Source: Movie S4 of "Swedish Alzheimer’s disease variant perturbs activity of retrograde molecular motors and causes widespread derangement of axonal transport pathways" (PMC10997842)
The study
The authors film fluorescently tagged amyloid precursor protein (APP), early endosomes and lysosomes in axons of cultured human neurons, and compare normal APP with APP carrying the Swedish familial Alzheimer's disease variant.

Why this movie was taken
It is the normal (wild-type) APP condition. Neurons derived from human neural stem cells (H9 line), about 40 days in differentiation, were transduced with wild-type APP linked to GFP. Distal neuronal projections were filmed live on a confocal microscope (63x oil objective); those used for analysis were identified as axons by later pNFH staining. Bright spots are APP-GFP particles, shown in pseudo-colour (the frames run from dark blue to green-yellow). Single panel. No clock is printed; the methods give 2 frames per second for 30 s or 4 per second for 60 s, and about 60 distinct frames would fit the former (inferred). The scale bar is unlabelled. Which end is nearer the cell body is not stated.

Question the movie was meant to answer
Do APP-GFP particles move along the axon, in which directions, how fast, and how many stay still?

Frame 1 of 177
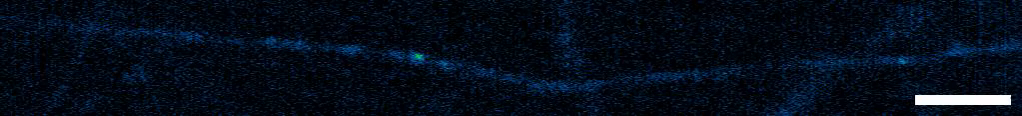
This is a stretch of distal projection, probably an axon, from a human stem-cell-derived neuron expressing wild-type APP-GFP. Work in other neurons shows that APP, a single-pass membrane protein, is made in the cell body, sorted at the Golgi into tubulovesicular carriers and driven outward along microtubules by kinesin-1, typically at a micrometre or more per second. APP taken back up from the surface enters endosomes, where BACE1 can begin the cleavage that yields amyloid-β, and dynein hauls many of these organelles back toward the soma and its lysosomes. The movie asks how wild-type cargo divides between the two directions and pausing, as the baseline for the Swedish variant, which BACE1 cuts more readily.

At this moment the axon carries little concentrated cargo. One compact APP-GFP particle stands out on one side of the shallow bend, with a much fainter punctum far along the other side. The dim, uneven signal along the shaft probably combines plasma-membrane APP with small carriers too weak to resolve, and faint neurites cross or run nearby. GFP alone cannot tell a secretory carrier from an endosome or lysosome, and a single frame cannot show whether the bright particle is moving or parked. With soma position unknown, later movement can be called opposite or same-way, but not anterograde or retrograde.

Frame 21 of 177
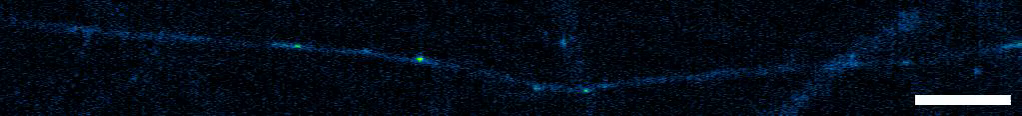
The axon is moving APP-GFP carriers both ways along its length while holding others in place. The bright particle keeps its position throughout, so it is parked, and the faint punctum along the far arm also stays put. A dimmer particle starts just on the bend side of the parked one and advances in even steps, each about a fifth of the scale bar. It passes through the bend without losing pace, leaving behind a second punctum that stays on the near side. Such persistent travel along one line fits microtubule motors rather than diffusion, though kinesin and dynein cannot be told apart here.

A second carrier runs the opposite way. It starts about two-thirds of a scale bar beyond the parked particle and moves away from the bend by a similar distance, in steps roughly half as long. It is weak at first and bright by the end. The shaft and parked particle sharpen over the same interval, so better focus probably contributes to that brightening and reveals cargo that was there from the start.

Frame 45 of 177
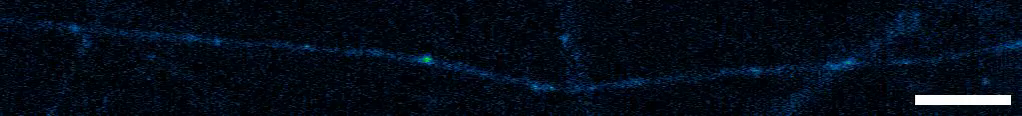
The axon sustains two opposed APP-GFP runs at different, steady speeds. The carrier that passed the bend travels on along the far arm for nearly two scale-bar lengths, while the one beyond the brightest particle moves the opposite way at about half that speed. The far-arm carrier covers close to a fifth of a scale bar per exposure throughout, a constancy expected of cargo pulled by engaged motors with few detachments. Such opposed runs fit kinesin-driven export and dynein-driven return, but which is which remains unknown without the soma.

Other cargo stays nearly still. The brightest particle barely shifts, and puncta persist on the near side of the bend and far out along the other arm. The opposite-moving carrier leaves a faint punctum near where it was brightest; that punctum was already there as the carrier approached, so it was overtaken rather than split off.

A weaker APP-GFP carrier also travels along the far arm ahead of the fast one, at perhaps half its speed or less, and probably accounts for the bright spot at the neurite crossing by the end. Both main movers dim, which may be focus rather than lost APP.

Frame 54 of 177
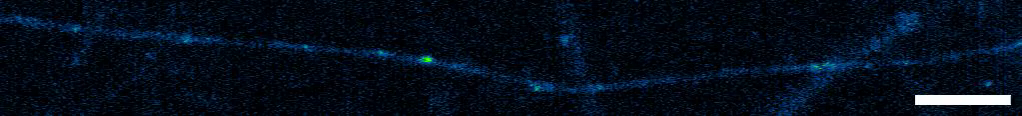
The axon keeps cargo running both ways, but the two runs now differ in character. The far-arm carrier advances in nearly even steps, about two-thirds of a scale bar in all, and reaches the neurite crossing. This uninterrupted progress fits sustained motor-driven transport. The opposite-moving carrier covers about half that distance in shrinking steps, perhaps because its motors are detaching or opposing each other, or because it is approaching a pause.

At the crossing the APP-GFP signal brightens and lengthens into more than one peak. The arriving carrier overlapping local cargo or the other neurite's signal would explain this without fusion. The weaker, slower carrier ahead of it is probably the dim punctum just clear of the crossing, so the fast one is closing on it.

A broad, weak carrier enters at the outer end of the near arm, heading bendward. The brightest particle and the puncta by the bend and farther out remain parked. One punctum beside the brightest particle, away from the bend, sharpens almost in place, so improved focus is likelier than arrival. Stationary cargo does not visibly block its moving neighbours.

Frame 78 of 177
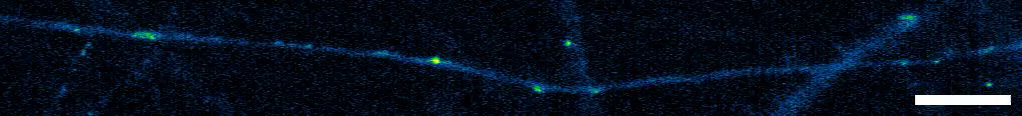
The axon now moves a broad second carrier in the bend-ward direction. This APP-GFP cargo crosses a small resident punctum near the outer end of the near arm and covers a little over one scale-bar length toward the bend, in steps that generally shorten. It meets the slow, opposite-moving carrier, which has just stopped, and by the end their signals form one long, bright patch. Overlap of two cargoes on neighbouring microtubules probably explains this; fusion is unproven, and sharper focus contributes, since unrelated puncta brighten too.

The far-arm carrier passes the crossing and continues outward at an unchanged pace, nearly reaching the edge of the field. It brightens where it meets a faint resident punctum, then moves beyond while that punctum stays. There it probably also overtakes the slower carrier that was ahead of it: a second punctum is left trailing just past the resident, pauses, then sets off the same way at roughly a third of the speed. Neither encounter slows the fast carrier, so cargoes seem able to pass one another, perhaps on separate microtubules. The crossing is left without a bright spot, so its earlier signal was mostly passing cargo.

The brightest particle creeps about a tenth of a scale bar toward the bend while the bend punctum holds still, so it is perhaps weakly pulled or loosely tethered rather than fully immobile.

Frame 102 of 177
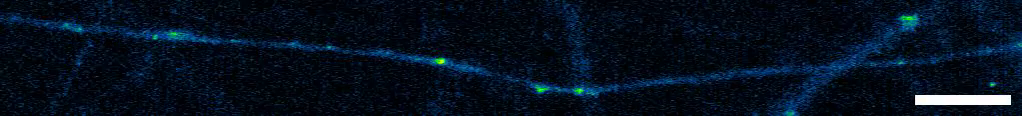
The neurite crossing at the bend carries an APP-GFP particle toward the axon, at first in small, similar steps, then in clearly larger ones, until a bright particle lies on the axon. This is probably the same particle, about half a scale bar from its start. Speeding up fits motors gaining a better hold on their track, but whether it has entered the axon at a branch point or merely crosses in projection is unknown, so it should not yet count as axonal traffic.

On the near arm, the long patch resolves into two cargoes, arguing against lasting fusion. The broader one drifts toward the bend by about a third of a scale bar. The compact one, probably the slow opposite-mover, first backs away from the bend, pauses, then jumps a quarter scale bar bendward near the end. Its resting place is then empty, so this is probably a true reversal, as when opposing motors trade control, rather than one particle fading as another appears.

On the far arm the fast carrier leaves the field almost at once. The slower one behind it covers about half a scale bar outward by the end, at roughly a third of the fast carrier's speed; the resident punctum just past the neurite crossing stays. The brightest and bend particles barely creep.

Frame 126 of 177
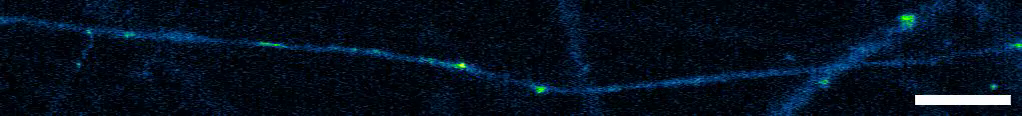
The axon shifts some of its slow cargo back into transport. The broader near-arm carrier barely moves at first, then runs about one scale-bar length toward the bend in uneven steps. It often looks stretched along the shaft, as expected of a tubular carrier, two vesicles in tandem or blur from motion during the scan. Its compact neighbour returns the other way by about a third of a scale bar, to where it had paused before, so its bendward reversal lasted only a moment, as in a brief contest between opposing motors.

The brightest particle, formerly creeping, advances about a quarter scale bar toward the bend in generally lengthening steps. Motors probably now outpull whatever tethered it, so "parked" was a temporary state. Dimmer cargo between it and the broad carrier also edges bendward, one punctum by about half a scale bar. The bend particle stays fixed and a punctum beside the brightest particle slips slightly the other way, which argues against drift or stretching of the whole arm.

The neurite at the bend carries its particle straight across and out of view, so that cargo never joined the axon. Another particle climbs the thick far-arm neurite toward its crossing; it too belongs to separate traffic so far.

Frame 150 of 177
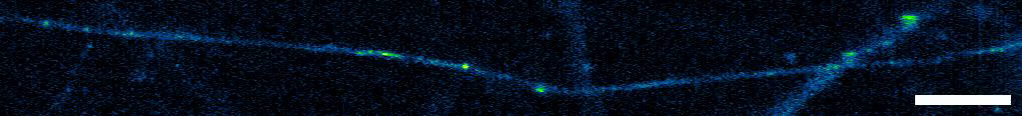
The axon now runs cargo both ways on the near arm and sends a second fast carrier along the far arm. On the near arm, a compact APP-GFP particle, probably the long-followed opposite-mover, first holds still, then leaves away from the bend, passes a small resident punctum and covers nearly a scale bar. A dimmer punctum stays behind at its resting place. That abrupt start fits motor engagement after a pause. It crosses paths with another broad, weak carrier that enters from the outer end and heads bendward.

The leading broad carrier approaches the bend, slows slightly as it meets a different, almost stationary punctum, and overlaps it. By the end the brightest peak lies bendward with a weaker tail behind, so the broad carrier has most simply gone past.

The far-arm carrier is faint but runs away from the bend in even steps for about a scale-bar length, at essentially the same speed as the first fast one. That match suggests the same kind of carrier and motor.

The brightest particle has nearly stopped again, so its advance was brief, and the bend particle remains fixed. On the thick neurite, the climbing particle continues through the crossing along that neurite while broader APP-GFP cargo shifts the other way, so opposed traffic there is separate from the axon's.

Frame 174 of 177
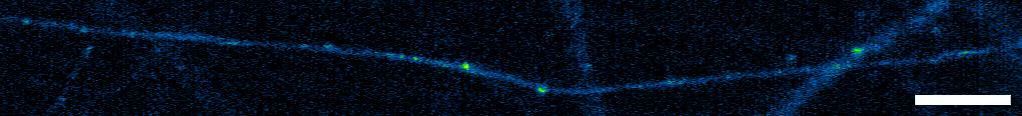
The axon ends this stretch with its near-arm cargo moving bendward past parked cargo. The two overlapping APP-GFP signals separate, arguing against fusion: the broad one runs about three-quarters of a scale bar as an elongated streak until it overlaps the brightest particle. A weak, stretched signal then appears just bendward of the brightest particle as the signal behind it fades, so the carrier probably slid past rather than docking. The punctum it had met creeps after it and seems to speed up at the end, though two weak puncta there blur its identity. The second broad carrier follows, about one scale bar farther toward the bend.

The outbound particle near the outer end slows, then stops after about a fifth of a scale bar, so its launch was a short run between pauses. The brightest and bend particles stay fixed, making stop-and-go motion more likely than focus or drift.

On the far arm, the second fast carrier keeps its pace into the neurite crossing, is masked there, and probably re-emerges beyond and passes the resident punctum. A long streak near the field edge moves the opposite way, toward the bend, by about half a scale bar, less than half as fast. The thick neurite carries its large particle out of view, while the one near the crossing edges the same way, then halts.

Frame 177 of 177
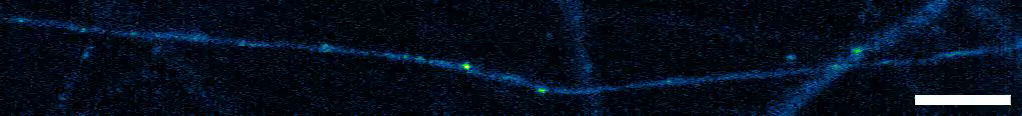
The axon holds most of its APP-GFP cargo in place over this last, very short interval, a single new exposure. The brightest particle, the bend particle and the one near the thick neurite's crossing do not move. On the near arm, the second broad carrier shifts a tenth to a quarter of a scale bar bendward and lengthens ahead, consistent with its earlier run. The outermost particle edges slightly outward, too little to call a restart. The far-arm streak creeps on toward the bend while dimming slightly, in line with its inward run.

Across the movie, this axon moves wild-type APP in both directions, with two fast carriers of matching speed on the far arm, slower stop-and-go cargo and a persistent stationary group. That mixture fits several carriers, or one kind under changing motor control and tethering; GFP alone cannot separate these. Without the soma's position or a calibrated scale, directions stay relative and absolute speeds unknown.

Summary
Axons carry APP in membrane carriers along microtubules; in other neurons kinesin-1 drives export and dynein drives much of the return. This axon moved APP-GFP both ways while holding some cargo nearly still. The file holds 60 exposures, so about 30 s at the stated 2 per second. From the start a fast carrier ran from the near arm through the bend and along the whole far arm at constant speed, probably overtaking a slower one near frame 69 (about 11–12 s), and left by frame 84 (about 14 s). A slower carrier moved the opposite way on the near arm, paused by frame 66, backed up, reversed briefly near frame 99, and was probably the particle that ran outward from frame 135 and halted by frame 159. A broad near-arm carrier entered by frame 54, hesitated, then ran bendward past a stationary punctum near frame 150 and probably past the brightest particle by frame 171; a second followed it. A second fast far-arm carrier appeared by frame 135. The brightest particle crept, advanced about a quarter scale bar during frames 102–126, and stopped again. The bend particle stayed essentially fixed, making whole-axon drift an unlikely cause. Together this suggests motor activity repeatedly interrupted by pausing or tethering, although no motor was visualised.

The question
Partly answered. APP-GFP particles move in both directions, but without the soma's position these cannot be called anterograde or retrograde. On the inferred timing, the two fast carriers cover 0.44 and 0.43 scale-bar lengths per second, the opposite-mover about 0.2 and the broad carrier about 0.25 during its run; the unlabelled bar prevents conversion to micrometres. About seven particles make clear runs on this axon, and most head from the near arm toward the far arm. In other neurons APP-EGFP moves mostly anterogradely (PMC3889811), so the far arm may lead away from the soma, but that is a guess. The bend particle, a punctum near the outer end of the near arm and one just past the neurite crossing stay within about a fifth of a scale bar through most of the movie, and the brightest particle is mostly still but shifts about half a bar overall. Changing focus, overlaps and cargo on crossing neurites make a stationary fraction unreliable. One wild-type axon cannot show any Swedish-variant effect.

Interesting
1. The brightest cargo is slow, whereas the two fastest carriers are dim and share one steady speed. Bright particles may be endolysosomes that have accumulated APP, and dim ones secretory carriers on a single motor type. Confidence is high for the matching speeds, low for identity: few particles, and motion blur dims fast cargo. Test by co-imaging APP-GFP with LAMP1, Rab5 and a Golgi-release cargo, comparing intensity and speed at shorter exposures.

2. The brightest particle creeps, advances and stops while the bend particle stays fixed, and the opposite-mover pauses and briefly reverses. Parking may be a reversible balance between opposing motors and a tether, such as actin or syntaphilin-like anchoring. Confidence is high for the movement, low for the mechanism. Test with longer recordings, actin disruption and acute kinesin or dynein inhibition.

3. Moving cargo overlaps parked or slower cargo and then goes past it, on both arms. Neighbouring microtubules may act as separate lanes, although brief docking or membrane exchange during overlap is not excluded. Confidence is moderate for passing, low for exchange. Test with super-resolution imaging and photoactivatable APP, asking whether label transfers between particles.

